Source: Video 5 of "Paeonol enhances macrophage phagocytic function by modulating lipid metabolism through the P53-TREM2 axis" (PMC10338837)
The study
The authors use cultured RAW264.7 mouse macrophages to test how lipopolysaccharide (LPS) and the plant compound paeonol affect phagocytosis and lipid metabolism, and whether P53 and the surface receptor TREM2 are involved.

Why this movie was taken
It belongs to a set on CRISPR-Cas9 TREM2-knockout cells. This one should be the LPS condition (0.2 µg/mL for 3 days, no paeonol). Fluorescent bioparticles, apparently zymosan (green), were added just before live imaging on a confocal microscope. The view is a single grey transmitted-light-like panel with at most faint green. A black band lies below the image in the first frame and above it in the last. The methods state one image every 5 s for 30 min, but the file has 145 frames, so its exact timing is uncertain. No scale bar or clock is visible.

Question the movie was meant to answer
How do LPS-treated macrophages lacking TREM2 behave when bioparticles are nearby, and do they take any up?

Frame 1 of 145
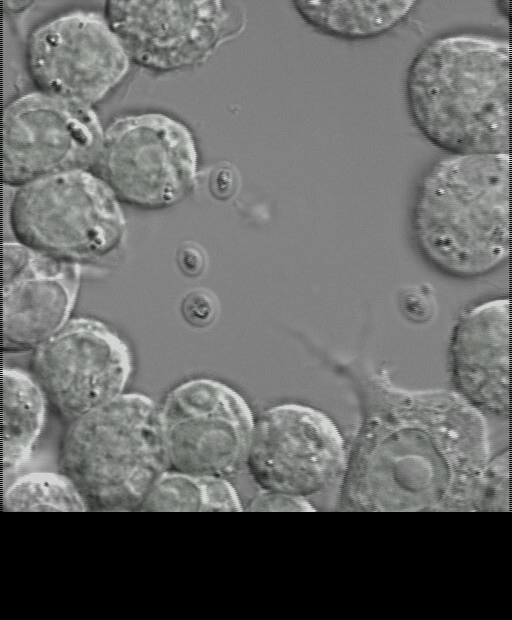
These are RAW264.7 macrophages, which take up yeast-derived particles such as zymosan through several surface receptors. In these cells, blocking Dectin-1 with laminarin halves zymosan uptake, while TLR2 is thought to supply inflammatory signalling rather than uptake itself [PMC1065330]. Actin then drives a membrane cup around the particle and seals it into a phagosome, within about 2–6 min of binding in RAW264 cells [PMC4502309]. TREM2, a lipid-sensing receptor that signals through DAP12 and Syk, can support uptake of some targets. Here it should be deleted, after three days of LPS signalling through TLR4, so the test is whether the remaining receptors still capture and engulf.

Most cells are rounded and packed together, bordering an open space. One large cell is flattened, with a clear nucleus, a prominent nucleolus and thin processes reaching into the gap, while another, at the upper edge, holds out a thin membrane veil, so some cells retain protrusive activity. Four small oval bodies, probably zymosan, lie free in the gap; one sits just beyond a rounded cell, apparently joined to it by a short strand. Several cells contain dark refractile granules, possibly lipid droplets or older phagosomes. In the lower cluster, one cell holds a rounded inclusion beside its nucleus with a trace of bioparticle fluorescence, which could be an ingested particle or simply a vacuole. No uptake can be judged yet.

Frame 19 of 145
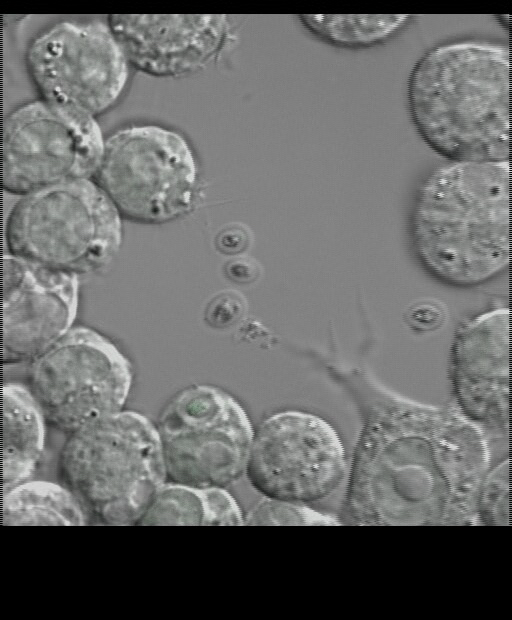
The rounded macrophage nearest the loose bodies touches or nearly touches one and fails to capture it. A short membrane strand links cell and body through frame 3, then shrinks to a spike as the body slips away. The cell next pushes a smooth, blunt lobe alongside that body, largest around frames 10 to 13, which flattens into a curved sheet by frame 15 and retracts, leaving fine filaments that could be retraction fibres or filopodia. Actin assembly probably drove the lobe, though its clear, granule-poor front would also suit a pressure-driven bleb. No phagocytic cup forms. The body moves off, and three now lie closer together, as expected of particles moved by fluid or Brownian motion.

In the lower cluster, the inclusion beside the nucleus roughly doubles its bioparticle fluorescence, which strengthens the case for a particle ingested before filming. If the dye is acid-sensitive, the phagosome could be acidifying, but a focus change could also brighten it. The free bodies show almost no signal. That does not exclude zymosan: in a companion movie of this study, bodies of the same form are engulfed and stay dim inside the cell.

The spread cell raises a thin upright process, and a granular clump comes near the tip of its other process. The upper cell's veil gives way to short spikes. No new engulfment is visible.

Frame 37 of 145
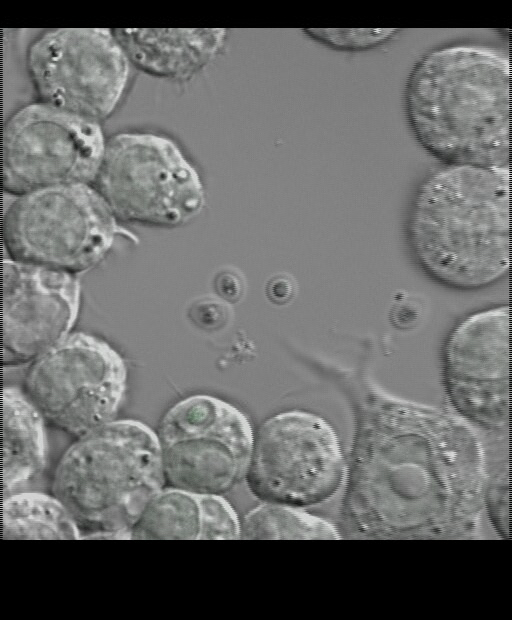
The macrophages keep remodelling their edges, but none captures a free body. The cell that failed earlier loses its long filaments and pushes out a broad, blunt front toward the gap, with several vesicles or droplets gathered there. Renewed actin assembly probably drives this, but the loose bodies have moved farther from it, so contact is never tested. Its neighbour below puts out a short curved fold late on, most likely a membrane ruffle, with no particle in it.

The spread cell shortens its upright process to a stub, as expected if adhesion was lost and actomyosin pulled it back. The granular clump drifts away from its other process, so it was not firmly held. The three nearby bodies tumble and regroup, consistent with unattached particles moved by fluid or Brownian motion.

The inclusion in the lower cluster stays green without an obvious further rise. That fits a retained particle but gives no evidence of continuing acidification. A thin filopodium-like process appears beside this cell, without capturing anything. One such field cannot attribute the lack of uptake to TREM2 loss.

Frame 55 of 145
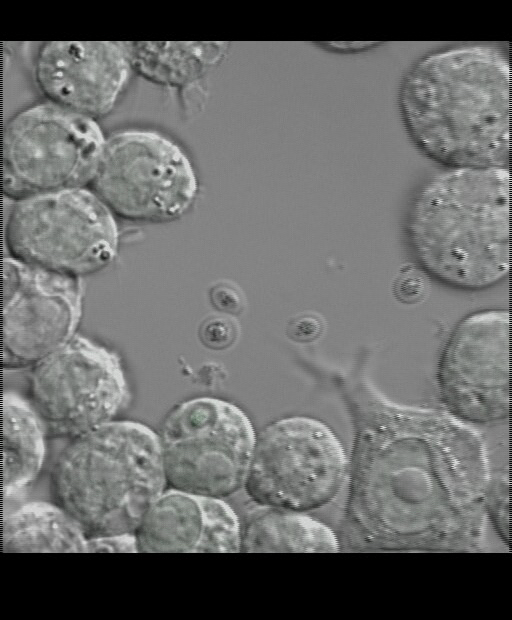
The macrophages keep building and dismantling protrusions, and still no free body is engulfed. The cell that advanced a blunt front holds it to about frame 46, then rounds up with its granules still near that edge, probably as actin assembly there declines and cortical tension pulls the membrane back. Its neighbour's fold becomes two short spikes and then collapses to a faint remnant, which fits a ruffle that met no target. The upper cell, by contrast, re-extends a thin veil, so LPS-treated cells can still make new protrusions.

Particles now come closer to cells. One drifts toward the spread cell's process tip by frame 52 and away again, without visible capture. Another settles beside a large rounded macrophage, whose edge shows no cup; whether they touch is unclear, so poor binding cannot be told from a missed encounter.

The green inclusion remains in its roomy vacuole, consistent with a retained phagosome, while that cell's filopodium-like process shortens and disappears.

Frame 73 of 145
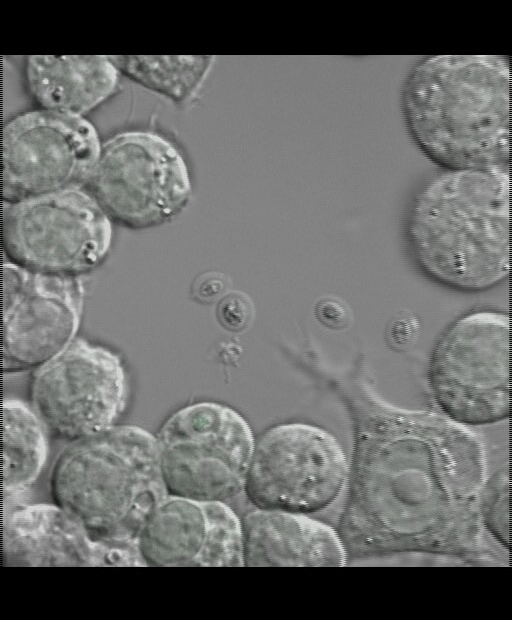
One encounter ends and another begins. The particle beside the large rounded macrophage stays there until about frame 61, then drifts toward the rounded macrophage below. At 5 s per frame that first stay lasted under a minute or so, shorter than the 2–3 min after binding at which cups are seen in RAW264 cells [PMC4502309], so it shows no firm hold but is a weak test of engulfment. From about frame 70 the lower macrophage extends a fine curved filament whose tip lies at the particle's near edge. In other macrophages filopodia hold bacteria in place before a lamella follows [PMC3791455]; here contact is likely but not certain, and no cup is visible.

The upper macrophage gathers its veil into a spike and pulls it in, leaving a pointed edge with a small tuft; fine threads, either retraction fibres or filopodia, span toward the cell below. The neighbour's ruffle remnant disappears. The spread cell also begins to raise a faint thread toward a second free body, without visibly engaging it.

In the lower cluster, a vacuole near a macrophage's edge, visible as a pale round space since early frames, fades and then reappears with a dark rim and a small refractile body. Nuclei sharpen at the same time, so changing focus probably revealed its contents. It could be a macropinosome or an older phagosome; it carries no bioparticle signal, and no particle was seen entering.

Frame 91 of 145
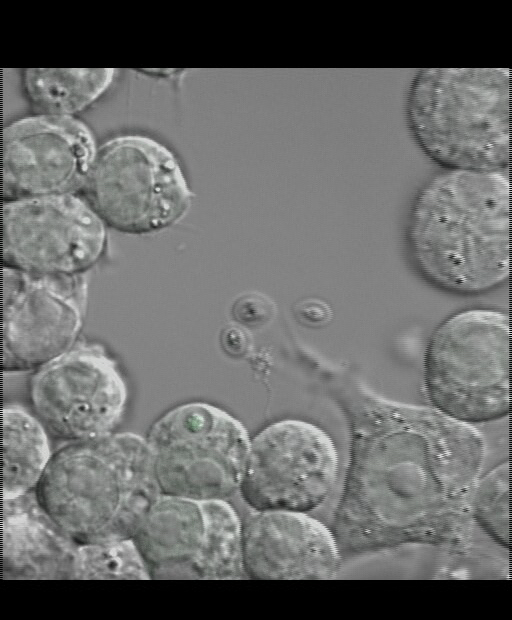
The right-hand rounded macrophage makes the closest approach to a free body so far. The gap closes along the fine filament through frames 74 to 77, and by frames 78 to 80 the body, recognisable by a small granule attached to it, lies with that granule at the cell's edge. Filopodial pulling would explain this, but drift toward the cell would look the same. In frame 81 the body abruptly leaves the focal plane and persists as a blurred spot beside the cell. It may be loosely bound above or below the plane; no cup or new inclusion appears.

The spread cell explores too. Its old upright branch dwindles, while a new thin filament grows from its other process until its tip lies beside another free body around frames 80 to 86. It then tilts away by frames 88 to 91, with the body left behind, so even if it touched, binding did not hold. The pair of bodies keeps tumbling freely.

The macrophage that failed to capture earlier draws its granule-rich edge into a small point, probably through local actin assembly. The upper macrophage moves steadily out of the imaged field, so its behaviour can no longer be judged, though fine threads still hang from its edge.

The inclusion's signal rises by about a quarter, which fits either phagosome acidification, if the dye is acid-sensitive, or a better-centred optical section.

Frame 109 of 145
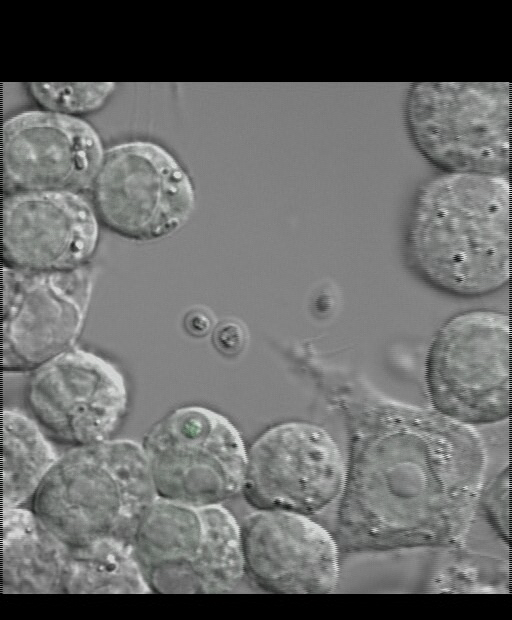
The spread macrophage makes the most sustained contact so far, but with the granular clump rather than an oval body. The clump reaches its process by frames 98 to 99, then moves irregularly along it toward the cell body, close to the process base by frame 109, roughly 5 µm in under a minute if the scale of a companion movie applies. Binding followed by rearward actin flow would explain this, but its jumps also fit loose rolling over the surface. It may be cell debris, and nothing closes around it.

The same cell's filament swings back toward the single free body and points straight at it in frames 93 to 95, possibly touching. The body then shifts outward and the filament gives way to fine threads, so this contact, too, does not become capture.

Beside the right-hand cell the blurred spot sharpens around frames 94 to 97 into a ringed body with its attached granule, showing that it is the same particle, bobbing through focus near the cell and not engulfed. It then blurs again.

The macrophage that failed earlier loses its small point between frames 103 and 106 and rounds up, while the nearby pair of bodies drifts away. The inclusion's signal peaks around frame 97, nearly three times its starting level, and then stays close to that level, so any acidification has stopped raising it.

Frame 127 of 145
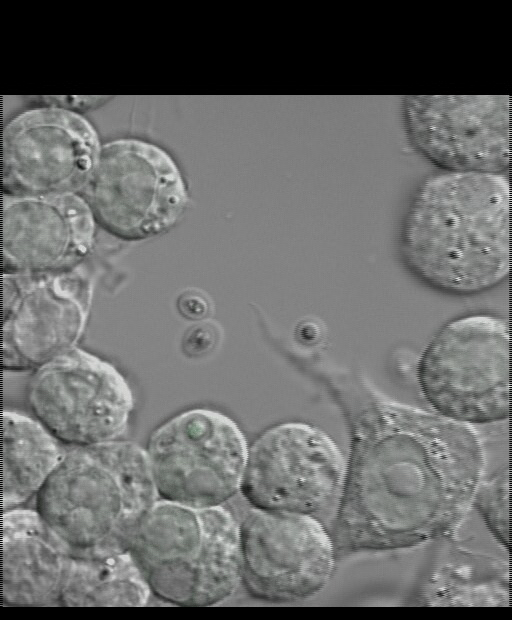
The macrophages renew their protrusions, but none engulfs a free body. Granular material, probably the clump that travelled along the spread cell's process, remains at the process base until about frame 119 and then cannot be told from the cell's own granular margin. Lasting attachment is likely; uptake is not shown. The process becomes smoother and tapered and reaches farther into the gap by frames 121 to 124, probably by actin-driven extension. A single free body drifts in close beside it, but the process does not wrap it.

A thin membrane sheet comes into view beneath the macrophage that failed earlier, faintly at frame 118 and clearly by frame 121. It appears rooted on that cell's underside through frame 124, bridges to the neighbouring cell in frames 125 and 126, and then crumples. It is probably a ruffle passing between touching cells, so its owner stays uncertain. It encloses nothing. The failed macrophage also grows tiny spikes on its gap-facing edge.

The blurred particle stays beside the right-hand cell, and its ring and granule show again around frames 112 and 121, so it is a particle and not a membrane bleb. Several minutes at the same edge favour a loose tether over chance passage, yet no cup is visible in this plane. The inclusion's signal falls by about a fifth, giving no support for continuing acidification.

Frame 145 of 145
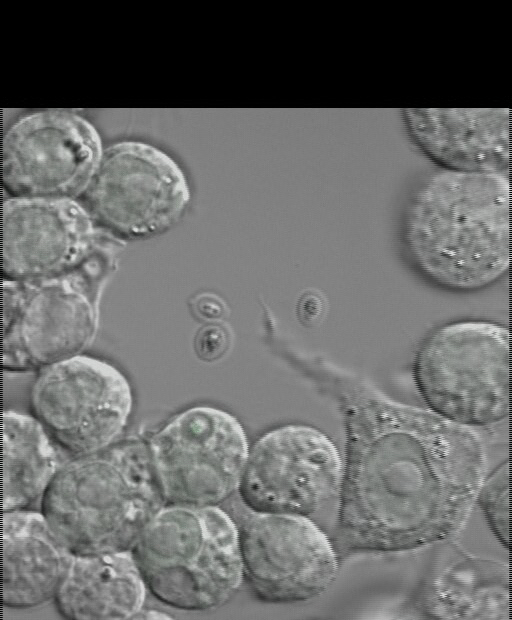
The macrophages end the movie still ruffling, without engulfing a free body. The sheet beneath the macrophage that failed earlier now hangs from the neighbouring cell's corner, curls through frames 130 to 134 and is drawn in by about frame 138. Between frames 140 and 145 spiky membrane thickens at this junction, and a dark rim sharpens around a rounded space. A pale patch lay at that spot before the sheet folded down, so this may be an existing vacuole or a gap between cells; a ruffle closing on fluid (macropinocytosis) remains possible but is not shown. No particle is visible inside, and which cell owns the space is unclear.

The failed macrophage extends faint threads or a thin veil, which shrink to a short spike at frame 139 and then retract. A thin flap also rises beside the cell holding the fluorescent inclusion, arching out around frames 136 to 140 and collapsing to small spikes by the end, with no particle beneath it.

The pair and the single body near the spread cell's tip remain unattached. The blurred particle hugs the right-hand cell's edge until about frame 140 and then nearly vanishes; it may have left the focal plane, or moved over or under the cell, so its fate is open. The inclusion persists, dimmer than at its peak, and was presumably taken up before filming. Protrusion therefore continues without observed capture, but few encounters and no comparison here leave TREM2's role unresolved.

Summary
RAW264.7 macrophages normally engulf a particle when surface receptors bind it and actin closes a membrane cup around it. Here the cells repeatedly reach free bodies or come close to them, but no cup is seen and no free body is seen entering. One rounded cell is joined to a body by a short strand in frames 1–3, loses it, pushes a lobe beside it around frames 10–13 and retracts; it advances a blunt front by frame 37, then rounds up after about frame 46. A second body rests beside a large cell until about frame 61. The right-hand cell then extends a fine filament toward it (frames 70–77), and it lies at that cell's edge by frames 78–80 before leaving focus at frame 81; it stays nearby, out of focus, until about frame 140. The spread cell's filament comes to a third body around frames 80–86 and 93–95 without holding it. A granular clump lands on its process at frames 98–99 and moves to the process base by about frame 110. One cell holds a fluorescent inclusion throughout; its signal doubles by frame 19, peaks near threefold around frame 97 and then falls by about 40%. Companion files of 360 frames fit 30 min at 5 s, and cell texture here changes per frame at a similar rate, so about 12 min at 5 s is more likely than a 30-min span. Actin turnover is inferred from shape.

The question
Partly answered. These presumed LPS-treated, TREM2-knockout macrophages remain protrusive and contact or approach particles, but I saw no new uptake. Frames 1–19 show the clearest failed approach, frames 70–97 a probable filament contact that brings a particle to a cell edge without a visible cup, and frames 93–95 a brief possible contact. Frame 145 still shows three bodies free; the fourth's fate is uncertain. The inclusion suggests that at least one cell had already ingested a bioparticle. The free bodies are almost dark, but in a companion movie of the same study bodies of this form are engulfed, so they are probably the phagocytic targets; they measure about 3 µm if that set's scale bar applies. In RAW264 cells cups appear 2–3 min after zymosan binds [PMC4502309], and most contacts here are shorter, so the failure may lie in holding particles rather than in closing cups. With few encounters, one focal plane and no matched wild-type or untreated field, the movie cannot say whether TREM2 loss or LPS reduces uptake.

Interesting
First, fine filaments appear to find particles without a cup following. In other macrophages filopodia hold bacteria until a lamella moves in [PMC3791455]. Here the hold may be too weak, or the next actin step may be missing; chance drift could mimic contact. My confidence is low to moderate. Membrane and actin markers with z-stacks, and optically held zymosan pressed to TREM2-positive and TREM2-null cells, would separate binding from engulfment.

Second, the inclusion is bright while free bodies are nearly dark. An acid-sensitive dye could explain this, but in one companion movie free bodies carry signal, and in another engulfed bodies stay dim for many minutes. Uneven labelling or optical sectioning is therefore as likely, and the later fall in signal argues against steady acidification. My confidence in acidification is low. Bafilomycin and a pH-insensitive second label would test it.

Third, one flattened cell keeps a large nucleus with a prominent nucleolus and a long process among rounded neighbours. The difference is clear, its cause is not: it may be polyploid, differently activated or simply better attached. It also makes the most sustained contact, with the clump. DNA content, activation markers and adhesion staining in single cells, scored with uptake, could distinguish these.

